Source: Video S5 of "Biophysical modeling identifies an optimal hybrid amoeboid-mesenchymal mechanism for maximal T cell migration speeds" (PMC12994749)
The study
The authors combine a biophysical model of bleb-based cell movement with experiments on human CD8+ T cells in 3D packs of polyacrylamide-based microgel particles (liquid-like solid, LLS). The microgels are either inert (unconjugated) or have type I collagen bonded to their surface (COL1-LLS), and cells can move through the spaces between particles.

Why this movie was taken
It is a confocal time-lapse following a single T cell in the microgel, from a pair showing one cell in each condition. From the file order this is probably the inert condition, but it could be the collagen-coated one; no label in the two frames seen settles this. Green should be the T cell (CellTracker Green CMFDA) and red the microgel (rhodamine B). Single panel, shown as a 3D rendering; the outline of the red volume differs between first and last frames, so the viewpoint or displayed region may change. The printed clock runs from 0 to 59 min. No scale bar is seen.

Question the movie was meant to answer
How do the shape and position of a T cell among the microgel particles change over time, if at all?

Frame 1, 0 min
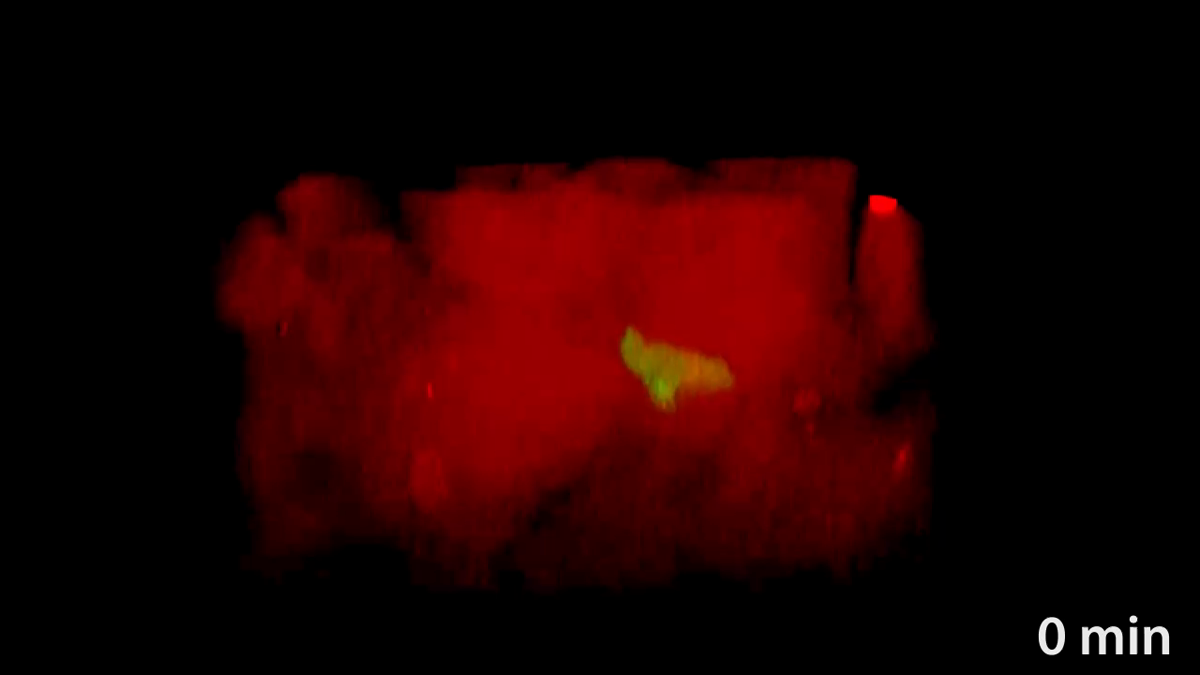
A human CD8+ T cell, filled with the cytoplasmic dye CellTracker Green, sits in a pack of rhodamine-labelled microgel particles and can advance only through the spaces between them. T cells in other confined settings move in an amoeboid way: actomyosin contraction of the cortex raises internal pressure, membrane bulges outward as blebs where the cortex is weak or detached, and a new cortex assembles beneath it. A bleb moves the cell only if the cell can push against, or grip, its surroundings. Inert gel offers mainly shape-based footholds and friction, whereas bonded collagen could add integrin adhesion. The movie tests whether this cell changes shape and place over an hour; the frame does not reveal which gel it is in.

At the start the cell is already far from round. Its body is elongated, with a blunt projection at one end, a tapered arm at the other and a short lobe from its side, as expected if the cell is moulded into a branching gap and probing more than one opening. These projections could be blebs, actin-rich protrusions or a trailing uropod; a cytoplasmic dye cannot separate them, and one frame cannot assign a front. The microgel appears nearly continuous around the cell, probably because the rendering overlays many particles in depth, so the pores themselves are not resolved.

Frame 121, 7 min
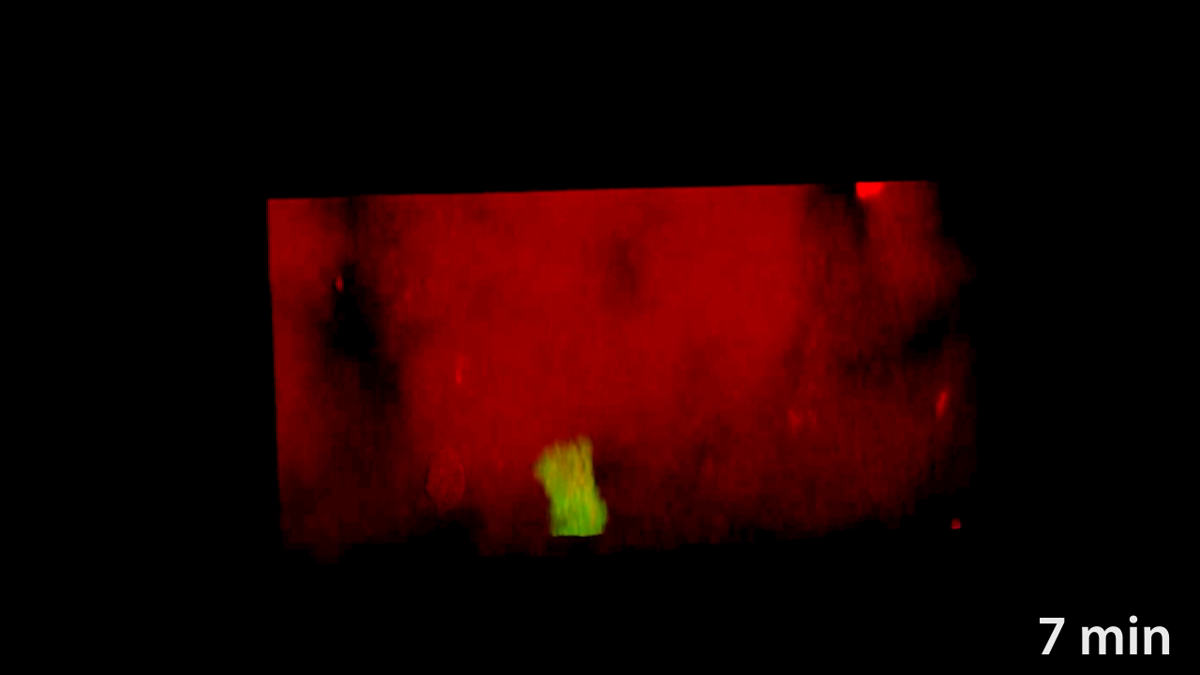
The T cell is migrating: it leaves its starting place and travels roughly one and a half to two of its own lengths through the pack in 7 min, while reference specks in the gel keep their relative positions apart from a small change in view. Passive drift with the gel is therefore unlikely.

Over the first two minutes the cell shortens and moves modestly sideways, with small lobes coming and going. By 3 min it turns and stretches along a new path, and at 5 min a narrow tip leads a broader body. By 6 min the rear has drawn up and the body is compact and wide, with little net advance, before it moves on again. Such stretching and gathering fits cytoplasm being pushed into a gap ahead, probably by actomyosin contraction, but the dye cannot show blebs or adhesion. The flat leading end at 7 min is probably cut by the imaged volume's edge.

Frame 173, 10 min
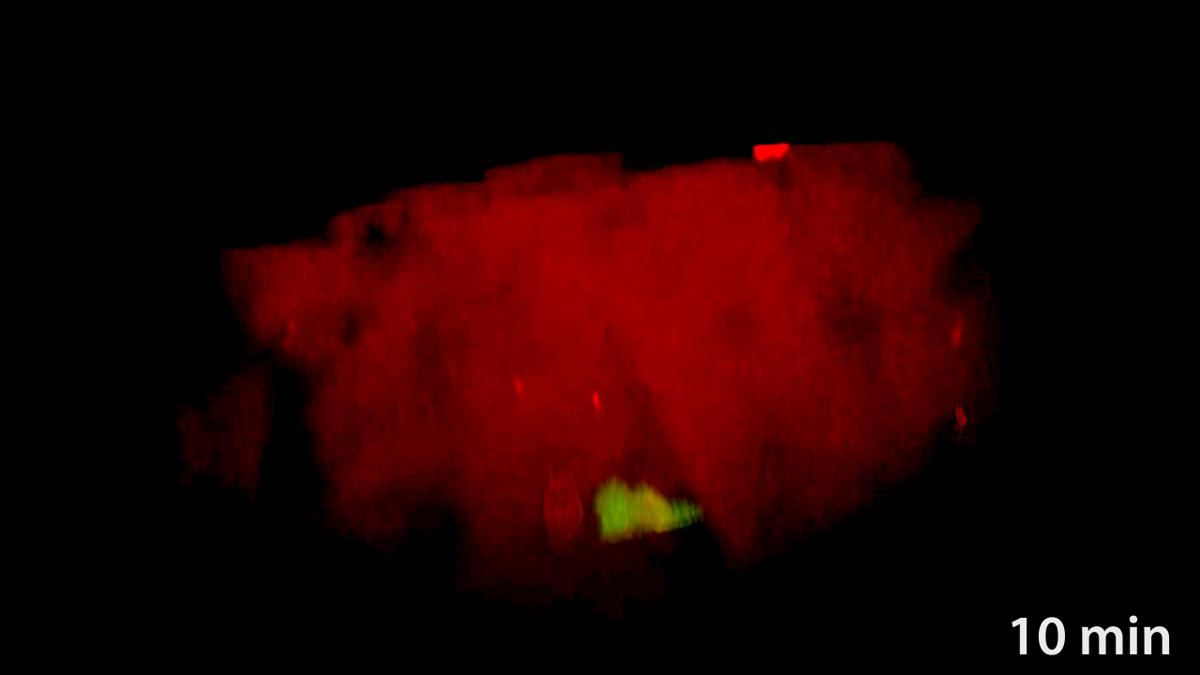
The T cell stops moving straight ahead as it reaches the lower limit of the imaged pack, and part of its body probably passes out of view there. Around 8 min its tall body shortens sharply to an L. By 9 min it is a shallow U with two raised ends, and at 10 min one end has drawn out into a narrow tip while the bulk of the cell gathers at the other. Its visible area falls by more than half between 6 and 9 min while its lower edge stays flat and at the level where it was already cut at 7 min, so the sudden shortening and the bend may show only the upper parts of a larger cell.

The change in the raised ends is still real reshaping: one end loses height as the other fills, as if the cell shifts cytoplasm between two openings, probably by cortical contraction. The tip could be a new front or a trailing uropod. The round-outlined gel feature comes closer to the cell only as the view turns, so the bend cannot be read as the cell curving around it. Net travel is small, about a third of a cell length or a little more for the part still visible.

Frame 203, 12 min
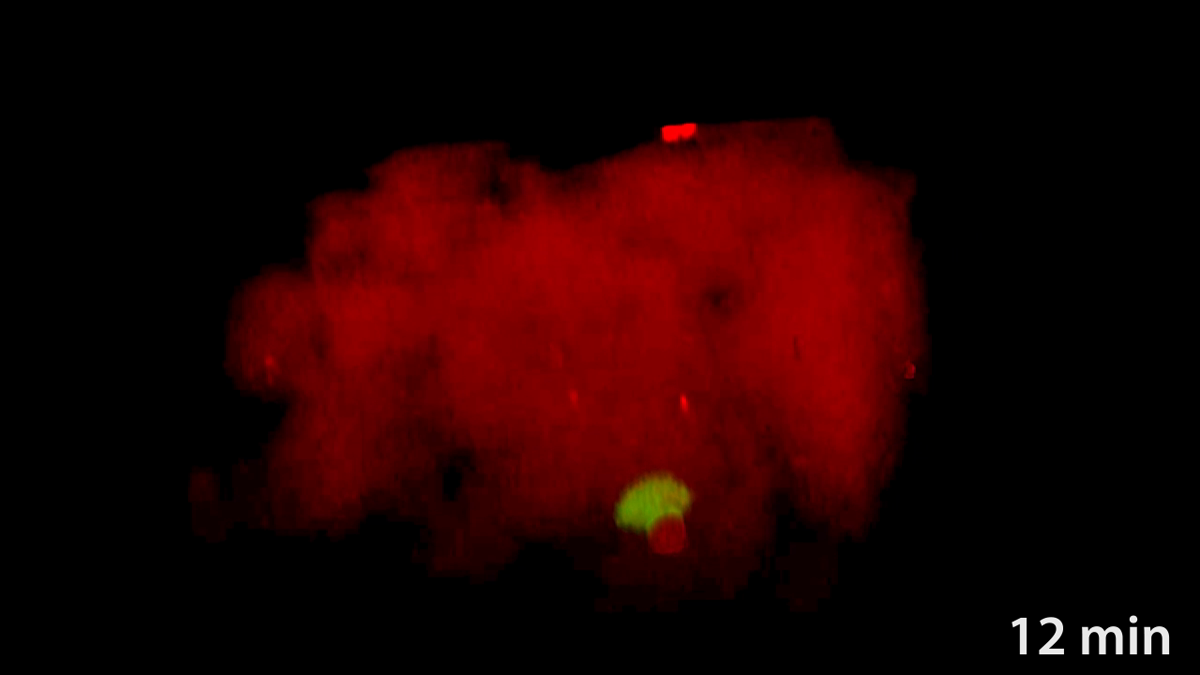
The T cell draws in its narrow tip and gathers into a compact visible body without clear net advance, so the extension seen at 10 min did not become a lasting front here. Through 11 min the tip becomes blunter and the main body more humped. At 12 min the cell first looks arched over the round gel feature with a small point still projecting, then settles into a smooth dome.

The arch is most simply explained by overlap: the feature slides across the cell as the view turns by tens of degrees, as expected if the two lie at different depths, and a cell that stays put would be more than one cell length from it. The notch is therefore poor evidence that the cell is pressed around a particle. The tip was either an abandoned probe or a uropod being pulled in, and cortical contraction probably returned its cytoplasm to the body. This looks like a pause, but the visible base still lies at the lower limit of the imaged pack, so movement of a hidden part cannot be excluded.

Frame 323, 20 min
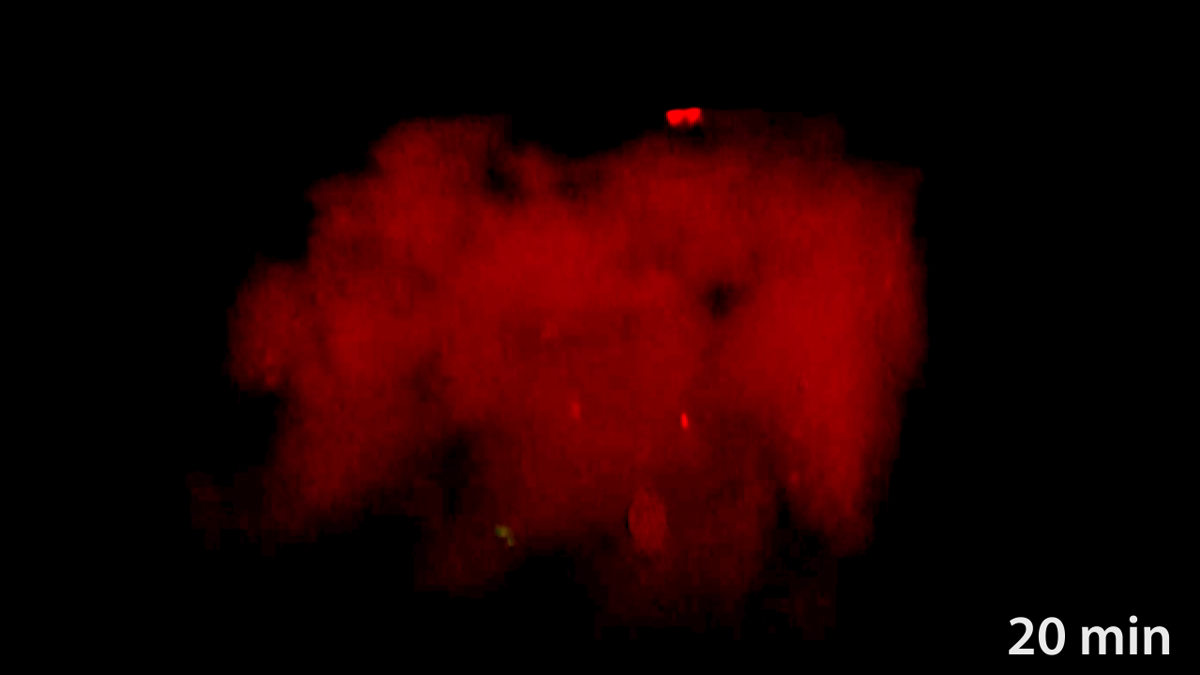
The T cell ends its pause and resumes migration, apparently crawling out of the imaged part of the pack. At 13 min it stretches obliquely where the round gel feature overlaps it in this view, and by 15 min it is a wedge with a narrow end pointing away from the feature. Only a sliver remains at 16 min, with a second faint piece already visible beyond its narrow end; at 17 min a small patch lies farther along that direction, then fades to a trace by 20 min. In nearly the same view as at 12 min, the trace is roughly two compact-cell widths from the starting position.

The narrow end was therefore probably the front, with cortical contraction pushing cytoplasm along a new gap. The gel features stay in place, which argues against drift, and the remnant's displacement makes dye loss from a dying cell less likely. The shrinking signal is probably the lower limit of the imaged pack cutting off the cell, which may show only its highest parts, so neither its volume nor its shape can now be judged.

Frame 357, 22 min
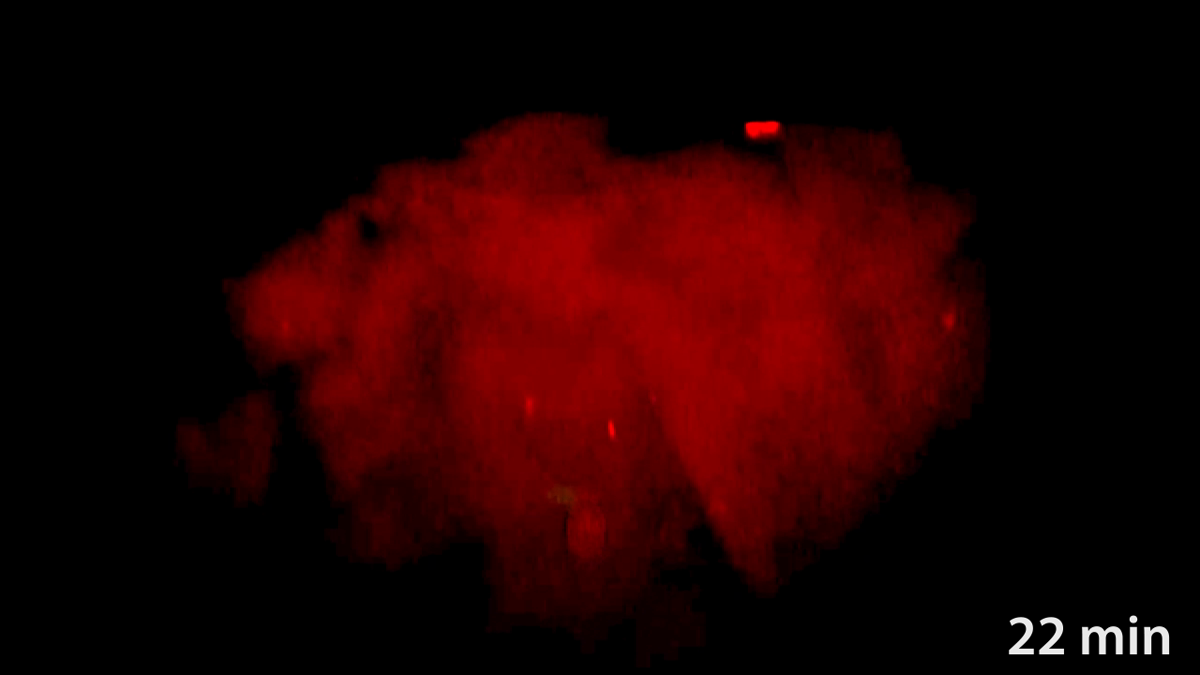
The T cell's signal disappears and then returns, so its exit from the imaged pack was probably only brief. The last trace is gone by late in minute 20, and most of minute 21 passes with no detectable cell. A faint patch then emerges above the round gel feature in this view late in minute 21 and is slightly broader at 22 min. A dead cell that had lost its dye would not regain signal this way, so a living cell pushing a lobe back into view, or turning back along a pore, is more likely. A second labelled cell entering, or gel hiding part of the cell in the rendering, also remains possible.

The patch looks much nearer the round feature than the trace did, but the turning view can account for that: allowing for the turn, the patch could lie within about a third of a cell length of the last trace, slightly higher in the pack. Re-emergence close to the point of loss favours the same cell, dipping below the imaged pack and rising again, over a long detour. The earlier idea of sustained outward migration is therefore weakened. Too little of the cell is visible to judge its shape or a bleb.

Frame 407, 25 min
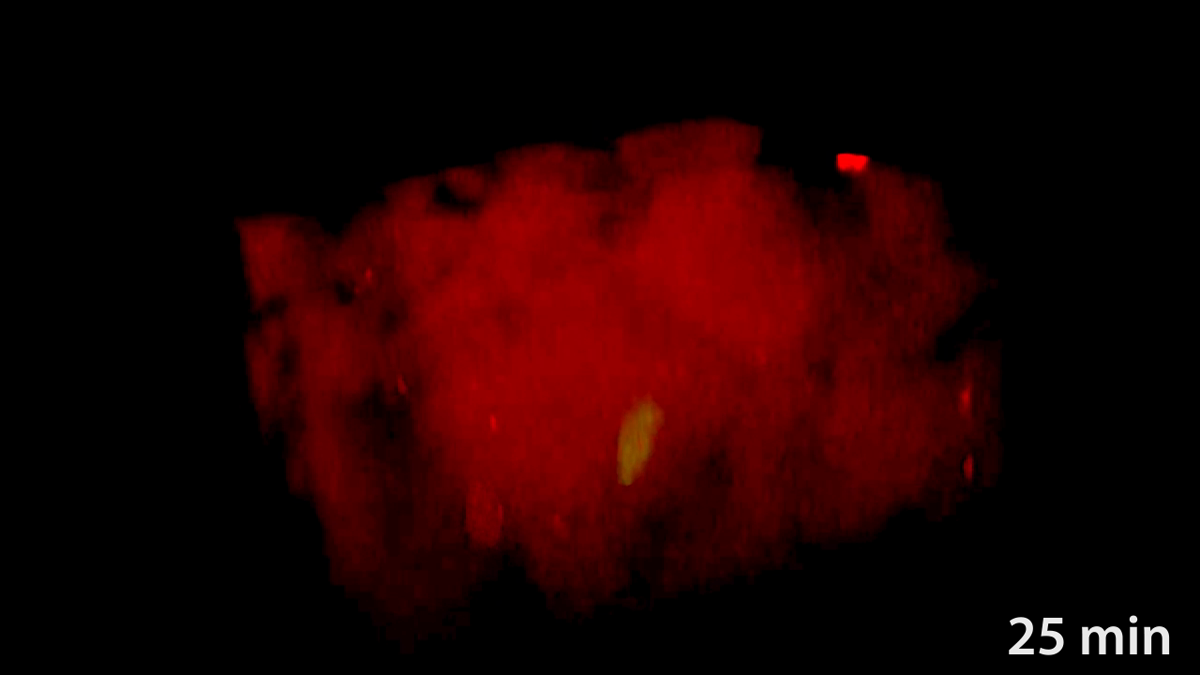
The T cell brings most of its body back into the imaged pack and is migrating again. The faint patch at 22 min widens and, by 23 min, becomes a solid, bean-shaped body, so this was more than a lobe briefly returning. A second labelled cell still cannot be excluded.

Later in minute 23 the cell is a wedge whose thin end trails low, toward the round gel feature as seen in this view. By 24 min that end has shortened and the body is fuller and more upright, and by 25 min it is a spindle. The order suggests a rear being drawn in behind an advancing body, probably by actomyosin contraction, as the cell moulds into a new gap. The turning view exaggerates sideways travel and the apparent parting from the round feature, but the cell also rises about half its length while nearby gel specks barely change height, so it is probably climbing away from the lower limit of the imaged pack. Neither blebs nor adhesion can be identified.

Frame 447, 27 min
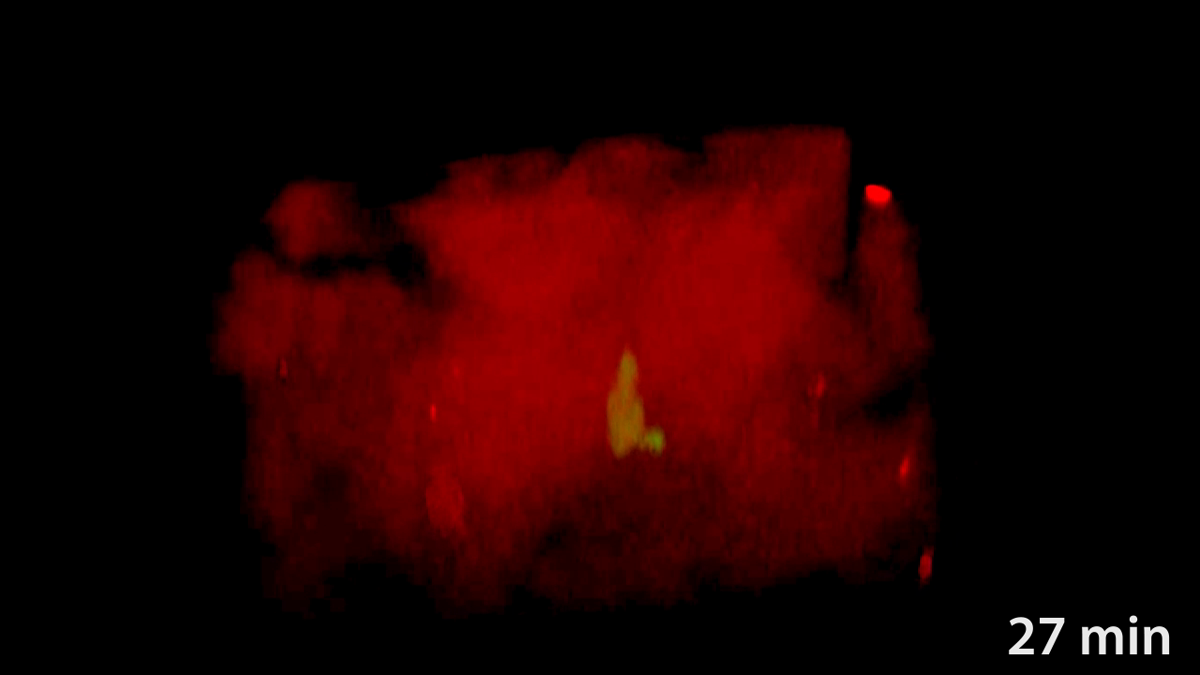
The T cell goes from a compact shape to a branched one, sending a narrow tip into one gap and a small lobe into another. Through 26 min the spindle shortens and broadens with little net movement. Around 27 min a point grows from its upper end and lengthens, while a knob emerges beside its base within about a minute and ends up joined by a thin neck. The tip rises by nearly half a cell length relative to nearby gel specks, but the base rises much less, so this is mainly extension, with modest advance of the body.

The tip continues the earlier direction of travel and is probably the front, filled by cytoplasm that cortical contraction squeezes forward. The rounded knob could be a bleb, a probe of a second pore or a uropod caught behind a constriction. Its speed and shape allow a bleb, but without a membrane or actin marker this is unproven, and the slowly turning view may have helped expose it.

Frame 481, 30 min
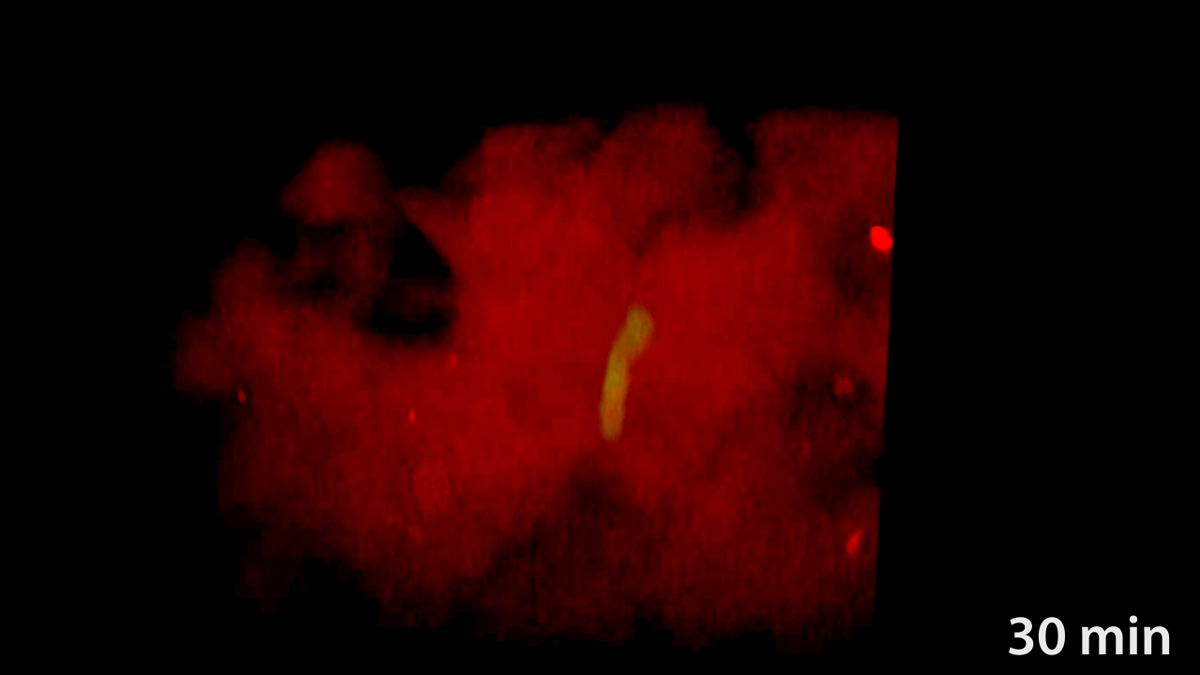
The T cell commits to one path: it gives up the side knob and moves its cytoplasm into the upper tip, which supports the earlier reading of that tip as the front. The knob shrinks against the base and is gone within about a minute, leaving a club with a narrow front and broad rear. This fits a retracting bleb, an abandoned probe or a uropod drawn in, although the turning view could also have hidden it behind the body.

During minute 29 the front fills out, rounds and bends to one side, while the rear thins. By 30 min the cell is a bent rod of nearly even width, as expected if it is moulding into a narrow, curving gap. Its front advances about a third of a cell length relative to nearby gel specks, but its rear follows only about half as far, so stretching still outpaces whole-cell travel. Cortical contraction at the rear is probably driving cytoplasm forward; the dye cannot show whether the cell also grips the gel.

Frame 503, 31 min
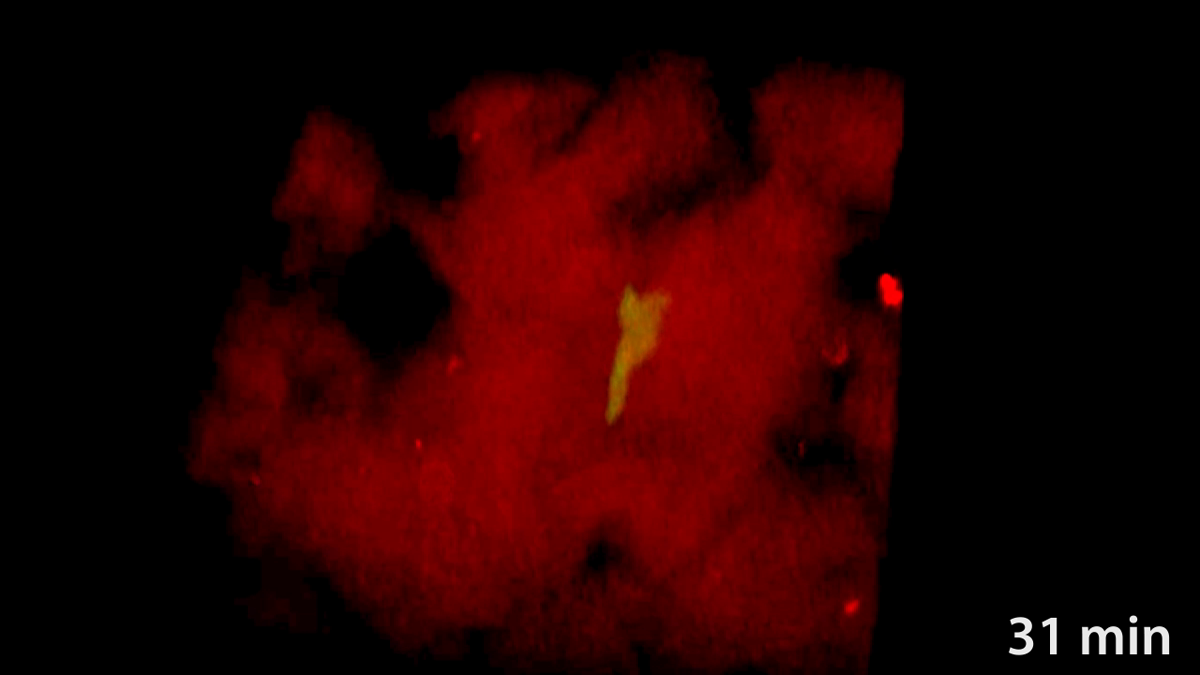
The T cell's front splits into two, as though it has reached a junction between particles and is probing both openings. The front first swells while the rear thins to a taper. It then flattens across the top and forks, with one corner drawing out first and the other sharpening into a second point by 31 min. Overall length hardly changes, so cytoplasm is probably being shifted from rear to front by cortical contraction, supporting the earlier choice of front. The path taken at 30 min has therefore led to a new choice rather than a settled route.

The short points look less like smooth, round blebs than like actin-rich protrusions, or a soft front squeezed into narrow crevices, but the cytoplasmic dye cannot decide. The tilting view may exaggerate the fork, though the progressive widening and notching suggest a real shape change. Because gel specks at different depths shift in opposite directions, net advance cannot be judged.

